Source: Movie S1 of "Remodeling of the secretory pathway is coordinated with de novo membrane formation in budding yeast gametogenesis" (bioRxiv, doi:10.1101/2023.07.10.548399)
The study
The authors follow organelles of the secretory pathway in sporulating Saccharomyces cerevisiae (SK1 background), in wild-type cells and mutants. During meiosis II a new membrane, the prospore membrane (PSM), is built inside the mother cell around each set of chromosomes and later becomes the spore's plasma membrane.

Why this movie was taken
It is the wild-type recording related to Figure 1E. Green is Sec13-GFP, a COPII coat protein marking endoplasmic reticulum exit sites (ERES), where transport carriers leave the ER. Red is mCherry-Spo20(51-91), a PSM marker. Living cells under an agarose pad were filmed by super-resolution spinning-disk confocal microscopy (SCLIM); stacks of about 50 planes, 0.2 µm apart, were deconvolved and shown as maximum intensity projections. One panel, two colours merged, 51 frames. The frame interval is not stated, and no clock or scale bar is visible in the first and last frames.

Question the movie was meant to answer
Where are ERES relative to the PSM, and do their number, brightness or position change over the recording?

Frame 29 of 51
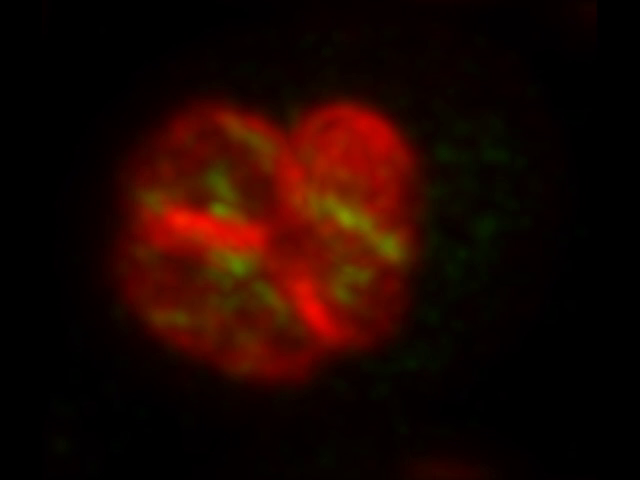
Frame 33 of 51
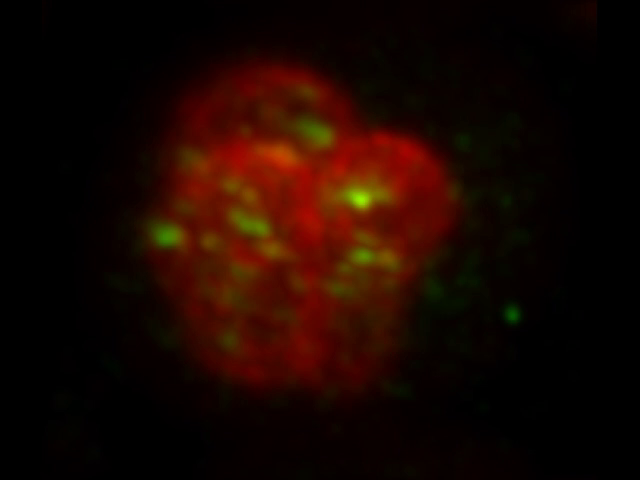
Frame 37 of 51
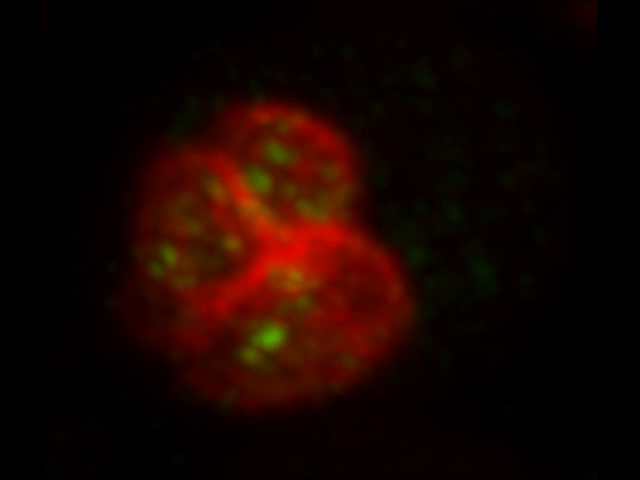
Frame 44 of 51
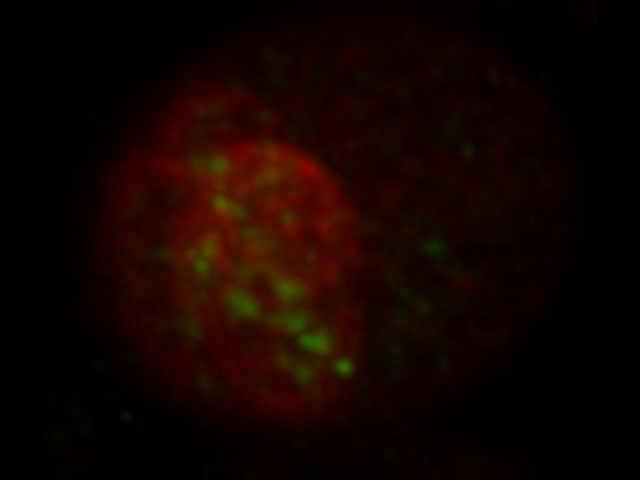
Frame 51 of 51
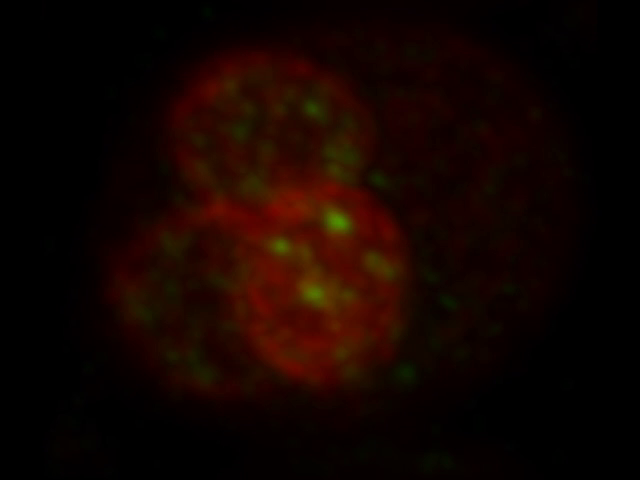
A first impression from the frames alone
Late, abrupt and lasting shift of the PSM lipid probe from spore membranes to mother cytoplasm. Seen: within about two frames the PSM walls dim while the mother haze, nearly absent since about frame 9, returns out to the cell edge and stays to the end. My earlier measurement had the cell total hardly changing, so bleaching or display scaling is a poor explanation. The background does not predict it. It roughly reverses the early loss of haze onto the growing PSM. Inference: the mother-facing leaflet may lose phosphatidic acid or surface charge after closure. Alternatively, mother cytoplasm may acidify, for example by vacuolar lysis, which is known late in sporulation; protonated acidic lipid should bind the probe less well. Probe trapped inside closed spores would stay bound, which fits the residual wall signal. The movie could therefore contain an unrecognised marker of a switch in membrane or mother-cell state.

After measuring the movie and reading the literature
Spore-membrane marker suddenly returns to the mother cell
In the one wild-type yeast cell filmed, about two hours after spore membranes began to form, a marker that sticks to charged membranes dimmed on the spore group and rose 2.6-fold over the mother cell within two 3-minute intervals, for reasons not tested.

What is missing comes first. This is one event in one wild-type cell (1 of 1). No closure, outer-membrane, vacuole, pH or second lipid marker was filmed, raw stacks are unavailable, and neither of the two other movies shows the event (0 of 2, both mutants). The cause is therefore untested.

What is seen is clear. The Spo20(51-91) helix marks the membranes growing around each nucleus. Mother red signal is about 25 before they grow, falls to about 8-10 by frame 13, stays low for thirty frames, then rises from 8.4 to 18.9 to 22.0 across frames 43-45. The spore group dims in the same intervals, by 14% to 43% depending on the measure; the largest value subtracts the risen haze and is an upper figure. Dim neighbouring patches and green mother haze do not follow, so gain, exposure or focus is unlikely, though focus-like steps occur elsewhere in the movie. At about 3 minutes per frame the step falls about two hours after the first membranes.

The late haze has the same edge-to-centre profile as the haze before spore formation, so it looks like a partial reversal of the original capture. Whether it lies in cytoplasm is not established. In stills the probe labels the mother's edge until 7 h, is absent at 9 h and is strong at 10 h, and Fig. S1C agrees. Figs 2A and 7B vary. The paper thus shows possible end states without comment, and its montage of this movie crops the mother away.

Both mutant movies show only falling haze, but they end at about two hours, roughly when this event starts.

The leading cause, at about 0.4, is a change in or loss of the outer spore membrane after closure. It is known to break down during wall deposition, and the probe reads total negative charge above a threshold. Against permanent loss, spore signal partly recovers afterwards; against a clean switch, it was already fading. That all spores change together is by eye only. Vacuolar lysis with cleavage of the probe is a live rival. Acidification is less favoured, on a weak green test.

The nearest paper opened is the closure review PMC10890087, which describes the biology but, in the passages read, not the probe's return. What is left as new is a timed return in one cell; it may be ordinary spore maturation.

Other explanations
1. Vacuolar lysis, with proteases cutting the helix off mCherry (about 0.2). For: a known abrupt, mother-wide event; spores crowded to one side in frames 38-43 later spread. Against: partial recovery of spore signal; mother rim labelled in 10 h stills, which free mCherry would not give; King et al. report loss of excluded nucleoporins several hours after the divisions. No vacuole marker.
2. Mother acidification (about 0.1), the reader's second idea. For: PA deprotonation promotes binding. Against: green haze does not fall (3.04, 3.35, 2.94), but it is weak and may be noise or autofluorescence, so this is a poor test. The paper measured pH dependence (Fig. 6C), but its direction is not given in the text I read.
3. Gain of anionic lipid by the mother plasma membrane, pulling probe back (about 0.15). For: 10 h rim. Not separable here from the lead.
4. Focus, projection or deconvolution effect (about 0.1). For: field or focus steps at 22-23 and 37-38; raw stacks unavailable. Against: neighbours and green unchanged at 43-45, though the neighbour patches are dim.
5. Light damage to this cell (about 0.05). Against: outline, green foci and spores persist to the end. Not tested with an undamaged control.

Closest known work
Nearest: PMC10890087 (passages opened; review). Same: PSM closure and rounding, outer-bilayer lysis, later vacuole rupture, same marker in figures. Left as new: the timed return of the probe to the mother, in one cell.
PMC6711709 (passages opened): same marker in time-lapse, and vacuolar lysis as an abrupt mother event; passages do not describe probe redistribution; its movies were not examined.
PMC4245137 (passages opened): probe reads anionic charge; in vitro and mammalian cells, not spores.
PMC7828665 (passages opened): same marker in late PSM development; no release described in the passages.
PMC8562846, PMC4659569, PMC12689160: search openings only. Eastwood 2012 and Nakanishi 2004 are cited by these papers and were not opened.

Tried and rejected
Gain, rescaling, exposure or z jump at 43-44: unlikely on neighbours and green; not fully excluded without raw stacks.
'About 40% leaves the spores': withdrawn as a single figure; measures give 14-43%.
First S2/S3 haze measure: S3 rise came from dim spores in the mask; corrected in a check, which shows a fall.
Mass conservation as proof: not used, projections do not conserve signal.
Automated cell area: threshold scales with haze, unusable; half-maximum edges used.
Rim-versus-cytosol profile: even early haze shows no rim although stills do, so it cannot place the haze.
Per-spore timing: not measured, spores overlap.
Shape change at 35-38 as closure: coincides with a field or focus step, not used.

